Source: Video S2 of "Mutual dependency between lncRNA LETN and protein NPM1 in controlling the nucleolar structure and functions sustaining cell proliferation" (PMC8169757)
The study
The authors study LETN, a human long non-coding RNA, and NPM1, an abundant protein of the nucleolus, in cancer cells. They test where the two are found, whether they interact, and what each does in the nucleus.

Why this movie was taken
It is one of several further live-cell examples accompanying Video S1. HUH7 human liver cancer cells were co-transfected with three plasmids: NPM1-mCherry (red), LETN carrying MS2 tags, and an MS2-GFP fusion protein that marks the tagged RNA (green). Both LETN and NPM1 are therefore exogenously expressed. Confocal imaging began 24 h after transfection, with a picture every 15 min for up to 12.5 h according to the methods; no clock is printed, and the file's 61 frames do not match that duration exactly, so its exact timing is uncertain. Layout: top left, all channels merged (All); top right, green (EGFP); bottom left, red (mCherry); bottom right, the greyscale channel labelled TD, apparently transmitted light. Scale bars 10 µm.

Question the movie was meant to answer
Where are the LETN and NPM1 signals in a living cell, how does each change over time, and how do their distributions compare?

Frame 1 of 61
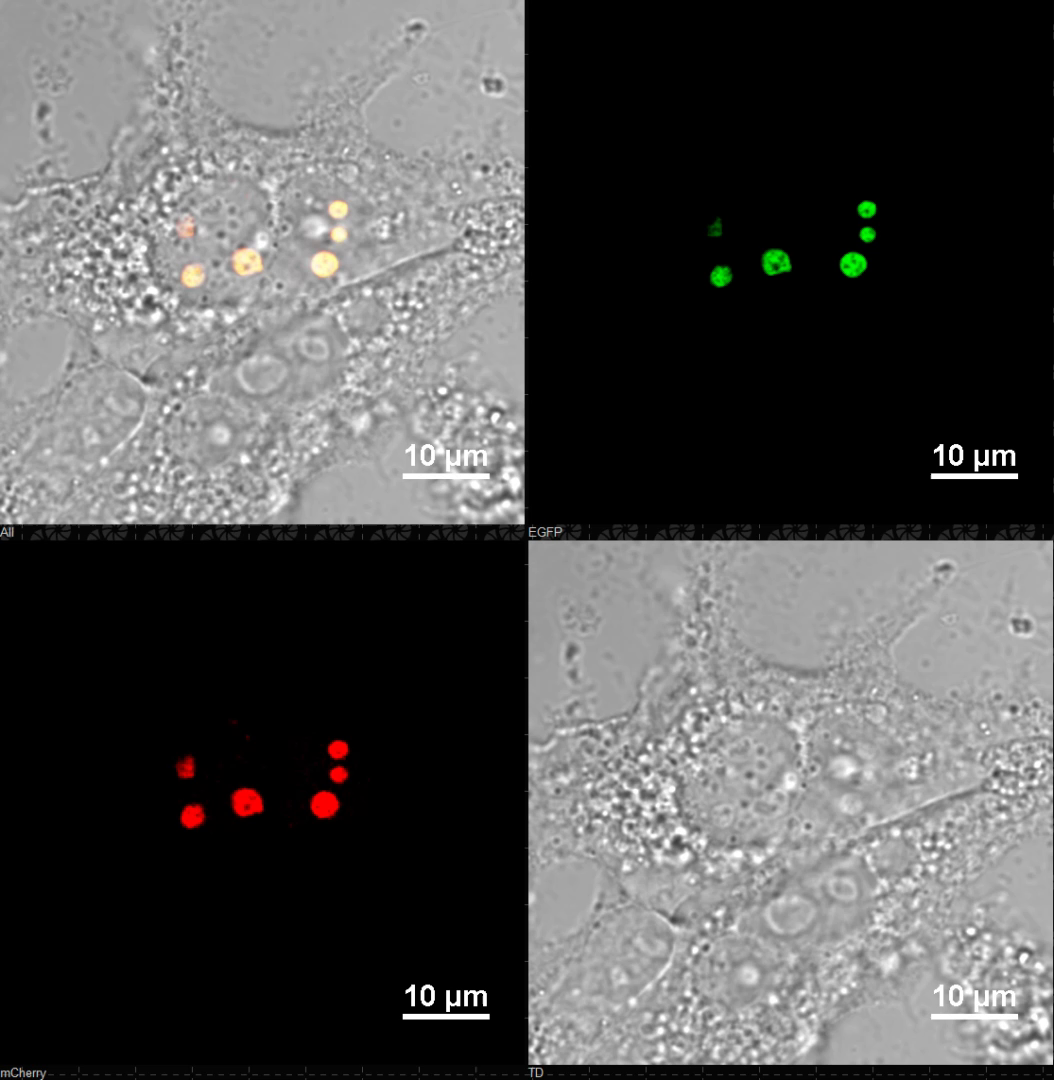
The nucleolus is the nuclear compartment where ribosomal RNA is made and built into ribosomal subunits. It has no membrane; its outermost layer, the granular component, is known from other work to be a condensate in which NPM1 pentamers bind one another, RNA and arginine-rich proteins (PMC5827731, PMC4786410), while molecules keep exchanging with the nucleoplasm. This experiment asks whether LETN shares that compartment and whether the two stay together over time.

At the start, two adjacent nuclei, in touching cells or one binucleate cell, already hold both molecules in the same bodies. Each nucleus has three, roughly 2–3.5 µm across, and every NPM1-mCherry body also carries MS2-GFP, the reporter for tagged LETN. The surrounding nucleoplasm and cytoplasm are almost dark at this display setting, so both are strongly concentrated in what are most likely nucleoli. Neighbouring cells show nucleolus-like bodies in transmitted light but no fluorescence, and probably were not transfected.

Small pockets inside the larger bodies are depleted of LETN and, less clearly, of NPM1; these may be the inner fibrillar regions where rRNA is transcribed. One body in the left nucleus is faint in both channels, probably lying partly out of focus. Overlap at this resolution fits an interaction but does not prove binding.

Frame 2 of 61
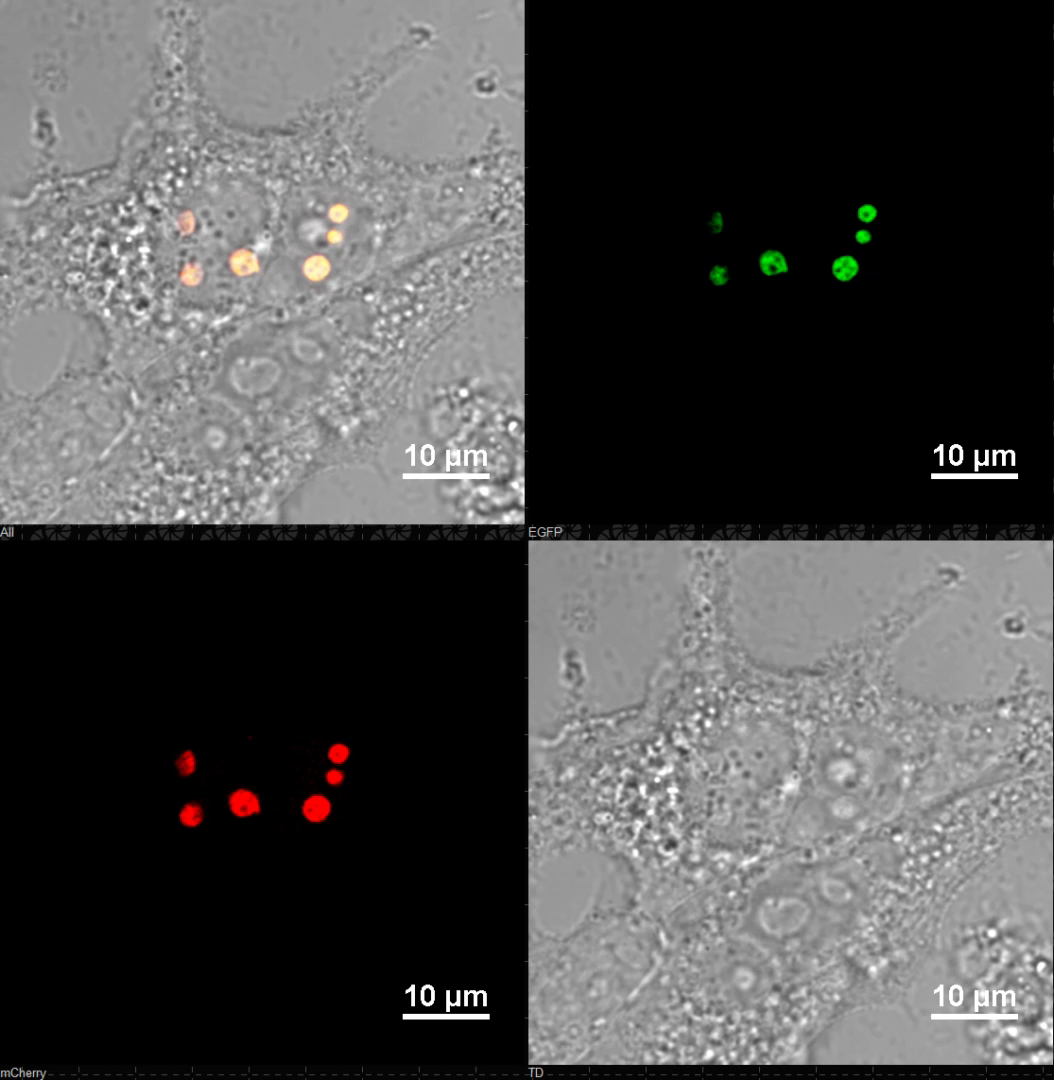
Both molecules stay in the same six bodies: each one keeps its NPM1-mCherry and its tagged LETN as it shifts by up to about 1 µm, and none fuses, splits or dissolves. In the right nucleus, the largest body moves farther than the two smaller ones, as if the nucleus turned slightly and carried its nucleoli along. Untransfected neighbours' nucleoli also shift by about half a micrometre, so part of this is probably cell or stage movement.

The large body in the left nucleus keeps its pointed corner and internal pockets in both channels. A free liquid droplet should round up, so this corner may be held by surrounding chromatin, which in other cells anchors and constrains nucleoli.

In the left nucleus's lower body, LETN signal falls more than NPM1. This could be a real loss of RNA, but the changed focus and a near-saturated NPM1 display could produce the same difference, so I would not yet call it separation.

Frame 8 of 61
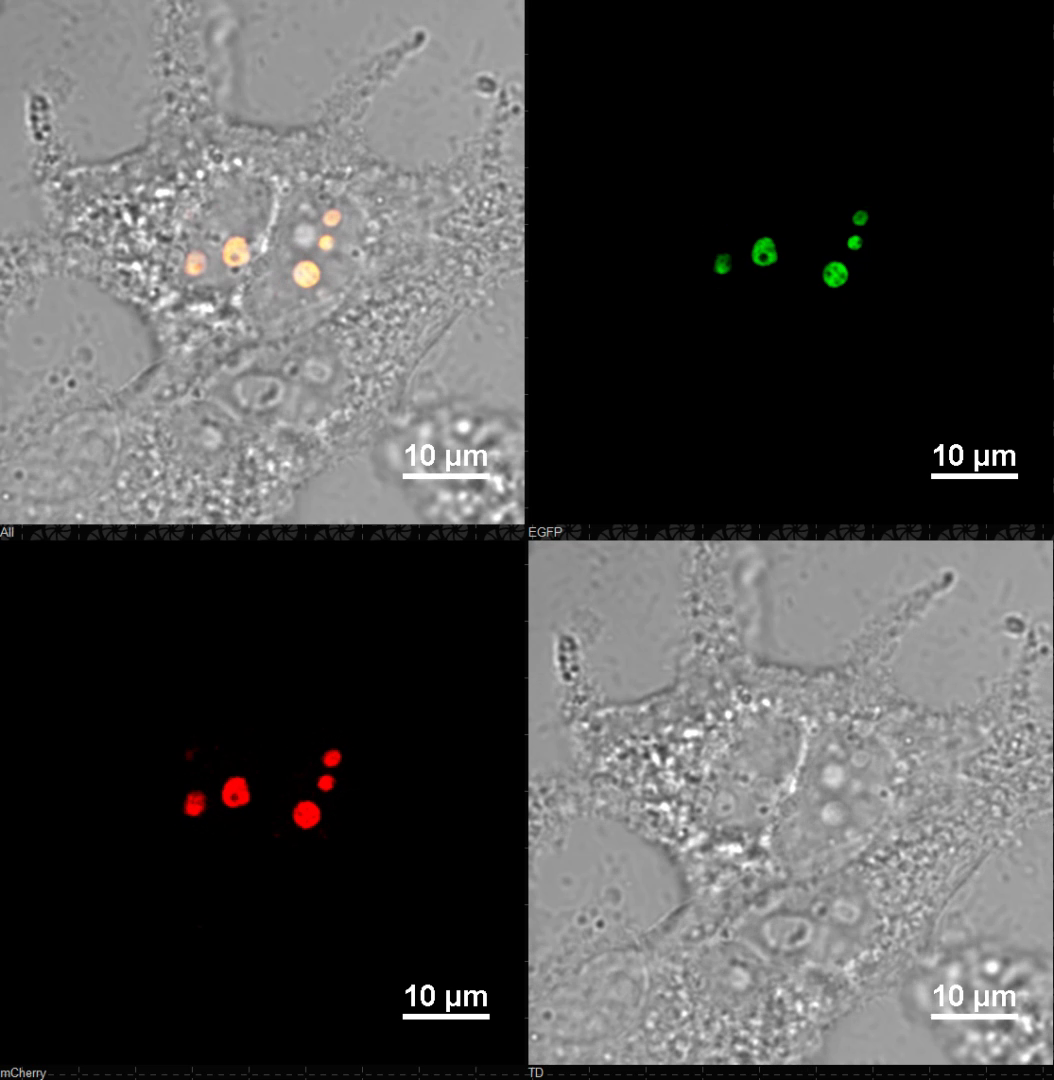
The two molecules still share their nucleoli, but the left nucleus is rearranging. Its large and lower nucleoli both shift about 1 µm toward the upper side of the nucleus and come closer together, from roughly 6 to 5 µm apart, while the right nucleus's trio moves slightly the other way, downward, and about 1 µm toward the left nucleus, largely as a group. Stage drift alone cannot explain that; nuclear rotation or tilt, plus chromatin movement, probably does.

The large left nucleolus mostly loses its pointed corner and becomes a smoother oval, keeping a pocket that is dark in both molecules. Surface tension may be rounding a condensate no longer held as tightly by chromatin, although a turning body would look similar.

The lower left nucleolus dims and recovers in both channels, twice, so its earlier LETN drop was probably mostly focus. The upper one nearly disappears, NPM1 outlasting LETN; it too flickered, so leaving the focal plane is likelier than dissolution. A refractile, nucleolus-sized body in the right nucleus lacks both signals in both frames; its identity is unclear.

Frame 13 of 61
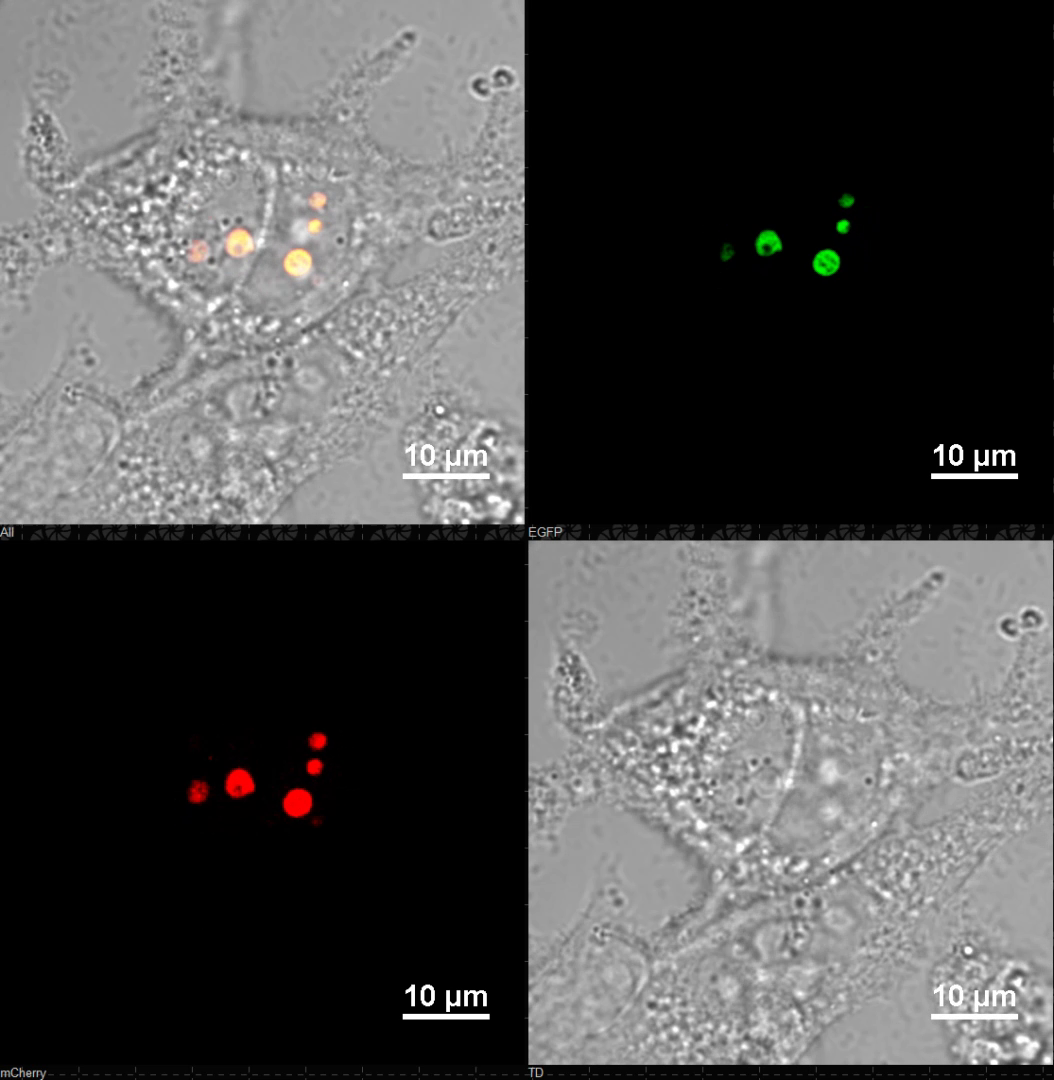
LETN and NPM1 remain together in the same five bright nucleoli while the nuclei that hold them move. The right trio, still largely a group, travels about 1.5–2.5 µm up and toward the left nucleus, whose pair moves about 1 µm with its spacing unchanged. The gap between the two largest nucleoli therefore narrows from roughly 8.6 to 7 µm. An untransfected neighbour's nucleolus shifts slightly the opposite way, so this is not just stage drift. The cell margins also look pulled in and sharper, so cell contraction or cytoskeletal pull is probably carrying the nuclei.

The lower left nucleolus ends dim and patchy, with LETN weaker than NPM1, but it brightened and dimmed repeatedly on the way. That favours focus over RNA loss. The large left nucleolus is again irregular, its pocket reaching the lower edge, which weakens my earlier idea of steady droplet rounding. Near the large right nucleolus, a faint NPM1 speck has no detectable LETN, but it is too dim to count as separation.

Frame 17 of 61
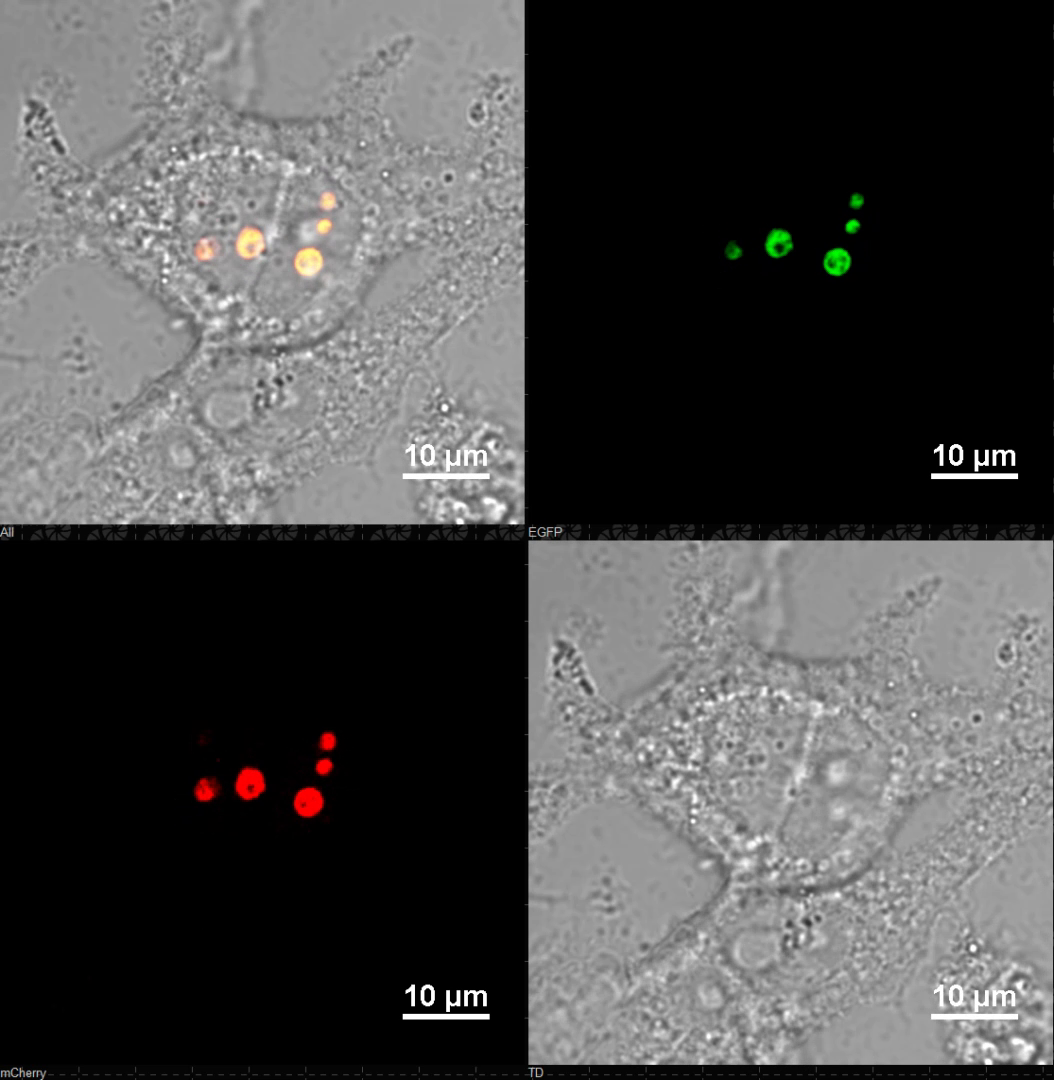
The cell is carrying both nuclei along as a unit, and LETN stays with NPM1 throughout. All five bright nucleoli move about 1 µm away from the cell's granular left end with their spacing almost unchanged, while an untransfected neighbour's nucleolus moves the opposite way. The granular end has drawn in and the lower border has become a sharper arc, so contraction probably drags the nuclei. The earlier approach of the two largest nucleoli has stalled at about 7 µm.

The large right nucleolus now reveals pockets in NPM1 where LETN also has them. The NPM1 display was probably saturated or focused differently before, so this strengthens the case for interior regions that exclude both molecules. The large left nucleolus is rounder again with its pocket retained; its outline fluctuates, by real deformation or turning.

LETN in the topmost right nucleolus dims and partly recovers, and the lower left one keeps flickering, with LETN weaker. Neither shows lasting separation. A faint NPM1 trace persists at the upper left nucleolus, favouring defocus over dissolution.

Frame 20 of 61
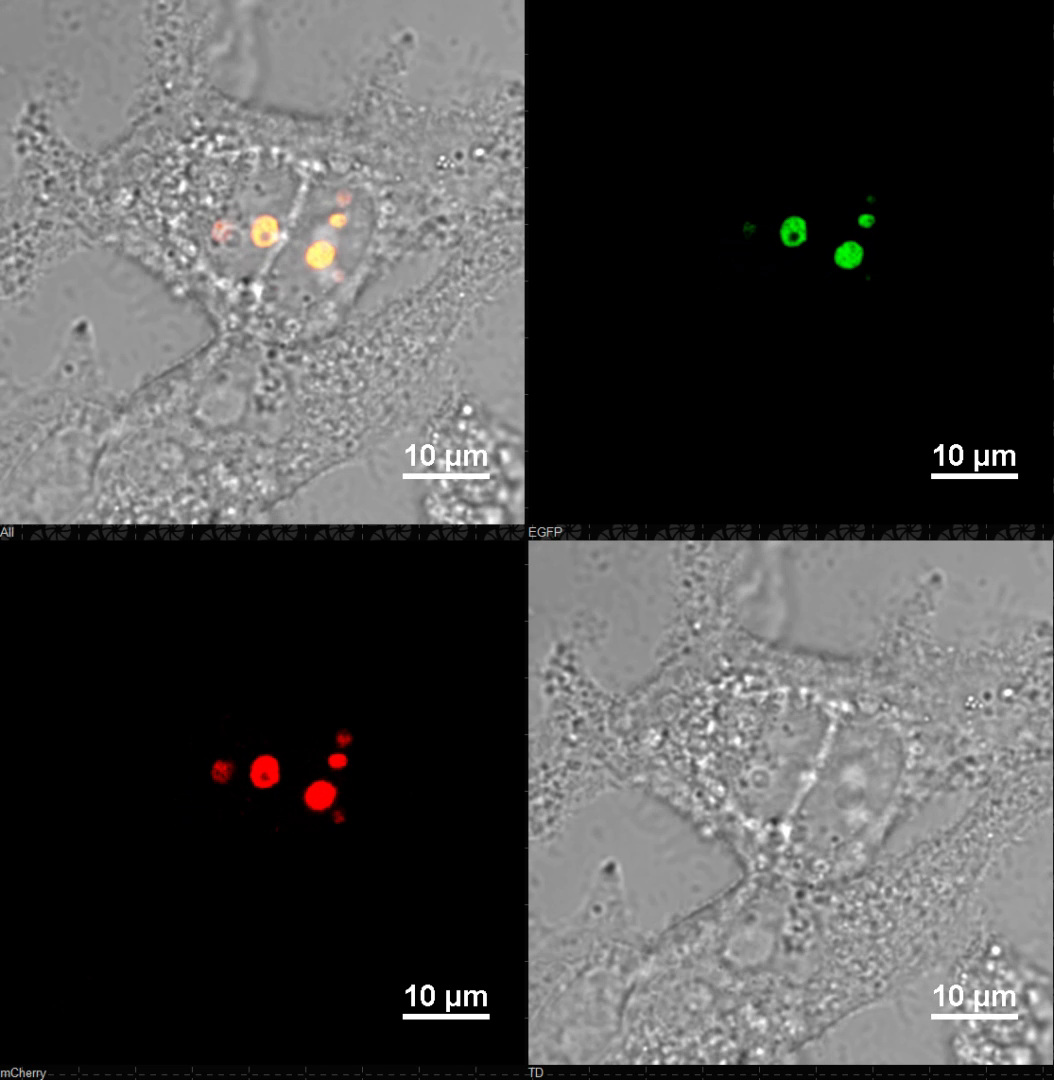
The two nuclei are being carried and turned together, and LETN and NPM1 ride with their nucleoli. The bright bodies travel about 1.5–3 µm further from the granular end, while both nucleolar groups and the refractile boundary between the nuclei swing the same way by roughly 5–10°. The sharp lower arc loses its contrast as the surrounding cytoplasm rearranges, so the pull on the nuclei probably comes from the cytoskeleton.

The right nucleus also seems to tilt. The faint NPM1 speck just beyond its large nucleolus brightens step by step into a small body, while the topmost nucleolus, at the opposite end, fades in both channels. The body keeps the speck's place relative to the large nucleolus, which does not shrink, so it probably entered focus rather than budding off. It carries a trace of LETN, and this nucleus therefore holds at least four such bodies, not the three I first counted.

The lower left nucleolus brightens, then dims, with LETN again faintest. In these dim bodies the displays cannot separate lower LETN content from focus.

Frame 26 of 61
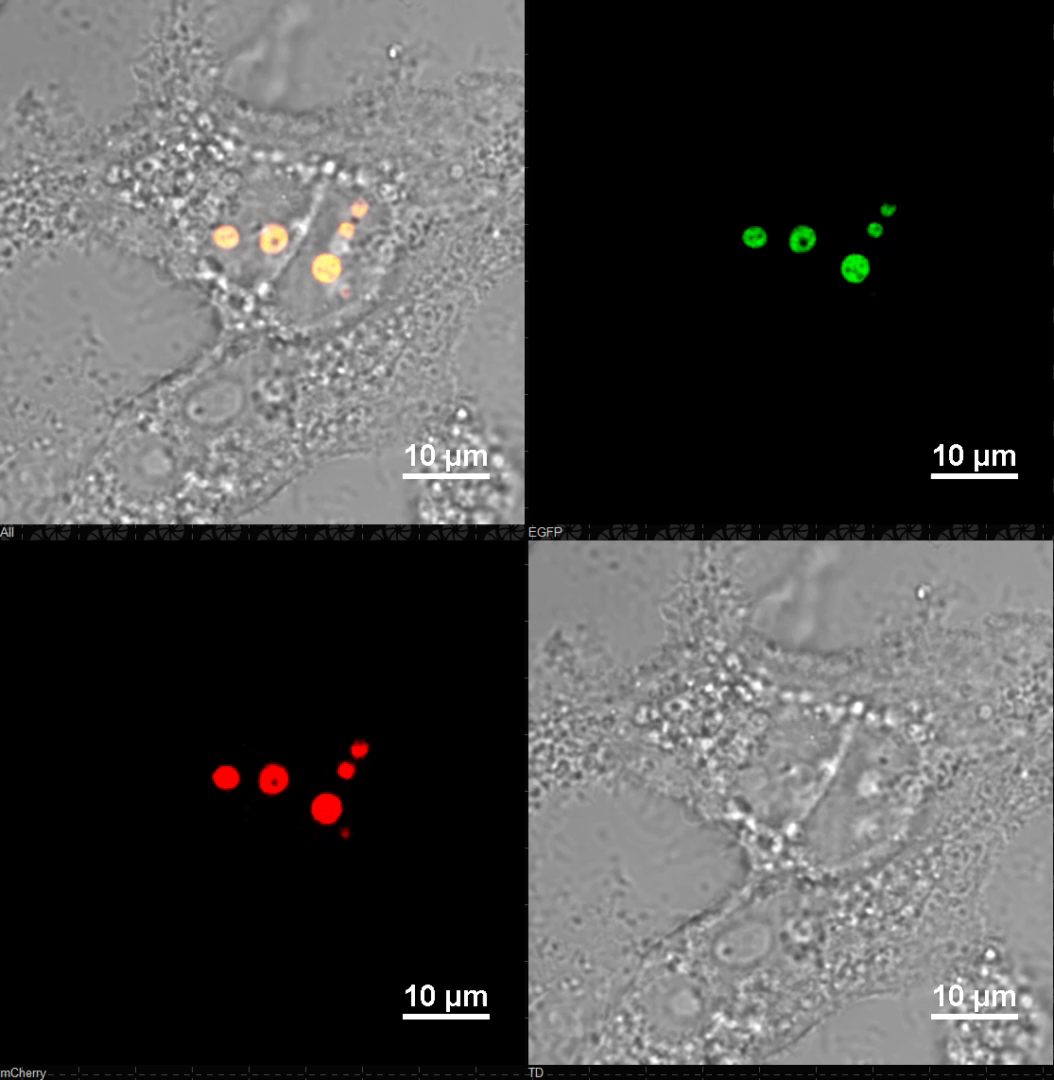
The dimmest nucleoli regain both molecules, which argues against their having lost LETN. The lower left nucleolus brightens with one brief setback, and by the end it has strong NPM1 and LETN and a dark internal band in LETN. The topmost right nucleolus recovers in both channels too. The two largest stay about equally bright, so a general rise in expression is unlikely. An untransfected neighbour's nucleolus also becomes sharper, which points to a focus change, and LETN's earlier weakness in these bodies was probably mostly focus and display threshold.

The nucleoli move about 1–2 µm toward the cell's lower border, partly reversing their earlier travel. Spacing within each nucleus grows by roughly 10%, as if the nuclei flattened or tilted back toward the imaging plane. The large left nucleolus becomes rounder, its pocket now more central and dark in both molecules. The small body beyond the large right nucleolus stays separate and flickers: NPM1 peaks twice, and each time a discrete LETN spot appears with it before both fade. It therefore holds both molecules, LETN being visible only when NPM1 is brightest.

